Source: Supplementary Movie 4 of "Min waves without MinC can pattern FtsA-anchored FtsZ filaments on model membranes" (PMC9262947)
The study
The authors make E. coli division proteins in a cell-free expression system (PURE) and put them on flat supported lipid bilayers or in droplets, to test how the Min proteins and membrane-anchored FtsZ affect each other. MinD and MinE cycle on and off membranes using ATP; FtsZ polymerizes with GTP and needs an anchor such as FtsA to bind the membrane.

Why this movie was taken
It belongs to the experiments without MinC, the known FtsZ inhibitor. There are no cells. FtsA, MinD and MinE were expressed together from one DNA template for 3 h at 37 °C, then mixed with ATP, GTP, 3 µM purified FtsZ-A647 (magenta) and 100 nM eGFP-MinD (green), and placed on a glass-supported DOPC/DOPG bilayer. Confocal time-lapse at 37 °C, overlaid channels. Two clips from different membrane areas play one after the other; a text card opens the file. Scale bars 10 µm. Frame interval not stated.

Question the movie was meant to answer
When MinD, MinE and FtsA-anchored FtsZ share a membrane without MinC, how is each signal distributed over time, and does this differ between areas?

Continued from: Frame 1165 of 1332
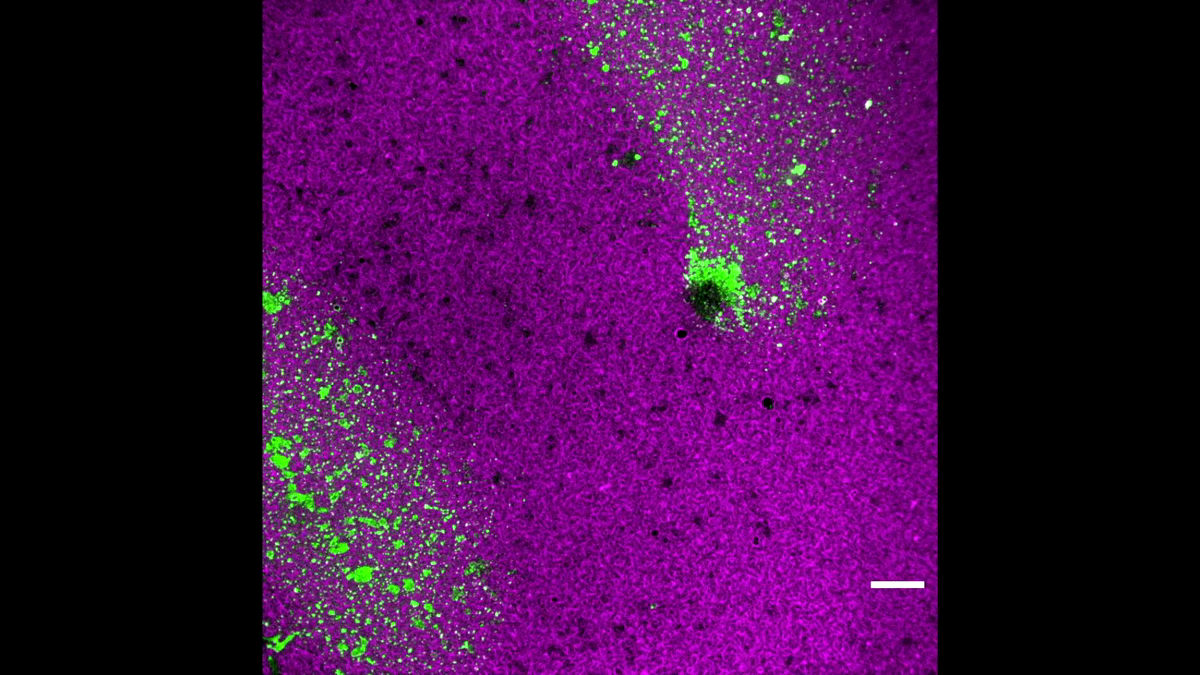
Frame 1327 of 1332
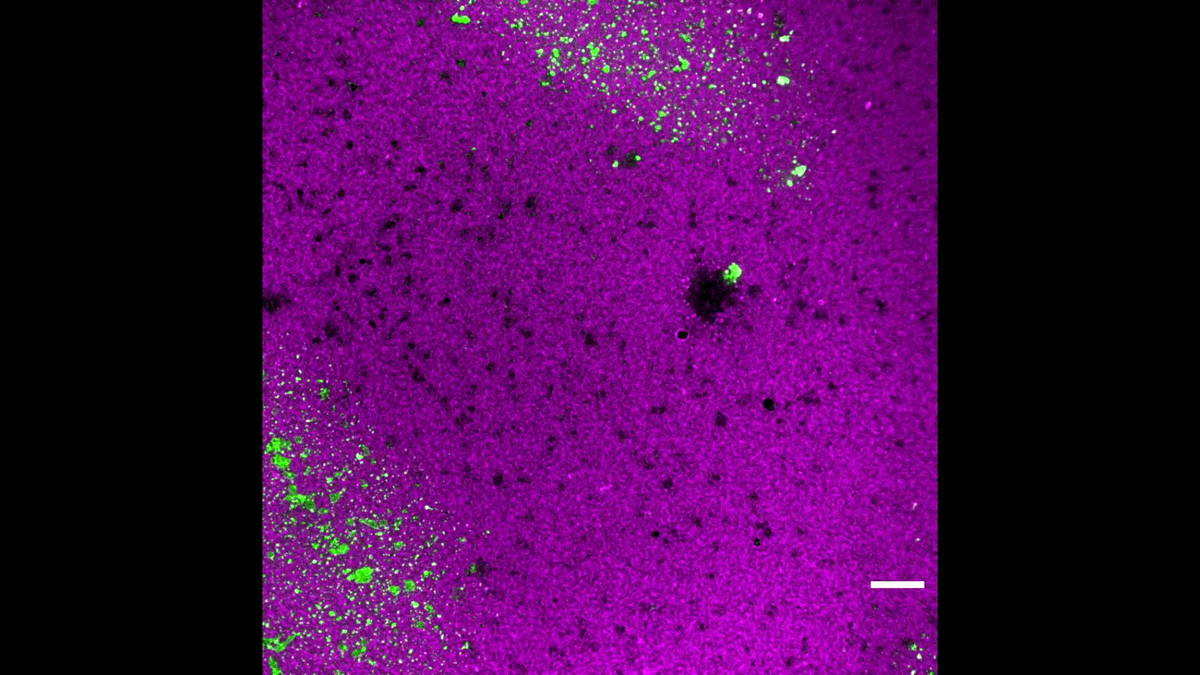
MinD and MinE completed another full cycle while FtsZ-A647 again only dimmed, by about 10% relative to unvisited membrane, so the two patterns can coexist over repeated passes. The second wave crossed from lower left, joined the remnant of the first below the FtsZ-free patch, then thinned to a neck and split, probably because MinE-driven release closed in from both sides. One part now lingers at the top; the other has almost left at lower right. A third wave is relighting the same attached structures at lower left.

MinD did enter the FtsZ-rich lower right, as dots and haze over persistent mesh, correcting my impression that it stayed out; dense FtsZ does not simply block MinD. Mesh remained right behind the rear and regained only a little brightness before the third wave. Across the view FtsZ kept rising more slowly than before. Probably many filaments stay anchored, or exchange quickly, through each pulse.

MinD moved around the FtsZ-free patch's margin, but its core stayed dark, so a membrane defect there remains possible. Why FtsZ resists displacement here, whether by denser anchoring or lower MinD coverage between vesicles, is unresolved.

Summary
MinD binds the membrane cooperatively with ATP, and MinE, unlabelled here, presumably triggers its release. FtsZ filaments share that membrane, probably through FtsA. The frame interval is unstated, so times are frame numbers and speeds cannot be given.

In the first area (130–439), MinD travelled as broad waves with diffuse fronts and sharp rears, returning to each site about every 230 frames. FtsZ-A647 faded as MinD accumulated and rebuilt from the moment MinD left until the next front. Thin mesh fell to roughly a tenth; the dense mesh along the lower membrane kept about 70% under similar MinD. Over one cycle FtsZ between waves rose by about 40%.

In the second area (481–952), compact MinD islands pulsed, split and vanished inside FtsZ-poor pockets. Islands fell from nearly 80 to about 50, covering 14% then 8% of the membrane. Vacated pockets slowly regained FtsZ, while the surrounding network kept its layout.

In the third area, labelled "Dim reorganization" (1003–1327), successive MinD waves passed, mostly on attached vesicles with haze between them. FtsZ dimmed only 10–15% beneath them, on top of a general rise across the view.

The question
Without MinC, MinD and FtsZ formed changing, largely complementary patterns in two areas but overlapped in a third, so distribution clearly differs between areas. Three areas appear, although the background mentions two clips. Travelling waves nearly cleared thin FtsZ (301, 439), pulsing islands kept it out of local pockets (481, 952), and other waves merely dimmed it (1003, 1165, 1327).

The movie answers the distribution question clearly, but the cause only partly. Competition for membrane between MinD and FtsA-anchored filaments fits best, and MinDE alone regulates unrelated peripheral proteins in other work [PMC6158289]. In the first area FtsZ loss followed how dense the mesh already was, not peak MinD, agreeing with an earlier proposal that bundles resist MinDE better than short filaments [PMC6823393]. FtsZ density may explain part of the difference between areas, but this is unproven: FtsA and MinE are unlabelled, this movie shows no condition without Min proteins or ATP, and display contrast may differ between clips. The paper's companion movie without FtsA, which does contain MinC, shows FtsZ following the Min waves, so anchoring probably matters for the opposition.

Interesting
1. FtsZ recovers slowly after MinD leaves (439, 952): abandoned pockets regain about a third of the surrounding level in 170 frames, three short Min pulses. Filaments, or FtsA itself, may have to rebind from solution. The lag is clear; its cause is a guess. Labelled FtsA and FRAP of both proteins would test whether the anchor leaves too.

2. Islands renew themselves almost only on FtsZ-poor membrane, and none clearly arose in intact mesh while their number declined (481–952). FtsZ may confine the Min pattern and gradually close its pockets, or the MinE/MinD ratio may set island size while MinD activity runs down. I am confident of the pulsing and decline, unsure of confinement. Comparing the same mixture without FtsZ, adding fresh ATP, then titrating MinE, would separate these.

3. Some membrane patches exclude FtsZ yet repeatedly bind MinD, and attached structures there often release it late (301–439). Lipid layering, composition or curvature could favour MinD over FtsA. The repeat is well supported; the cause is uncertain, since stacked membrane could simply hold more MinD. A lipid dye with z-stacks, and patterned bilayers of defined composition, would test this.

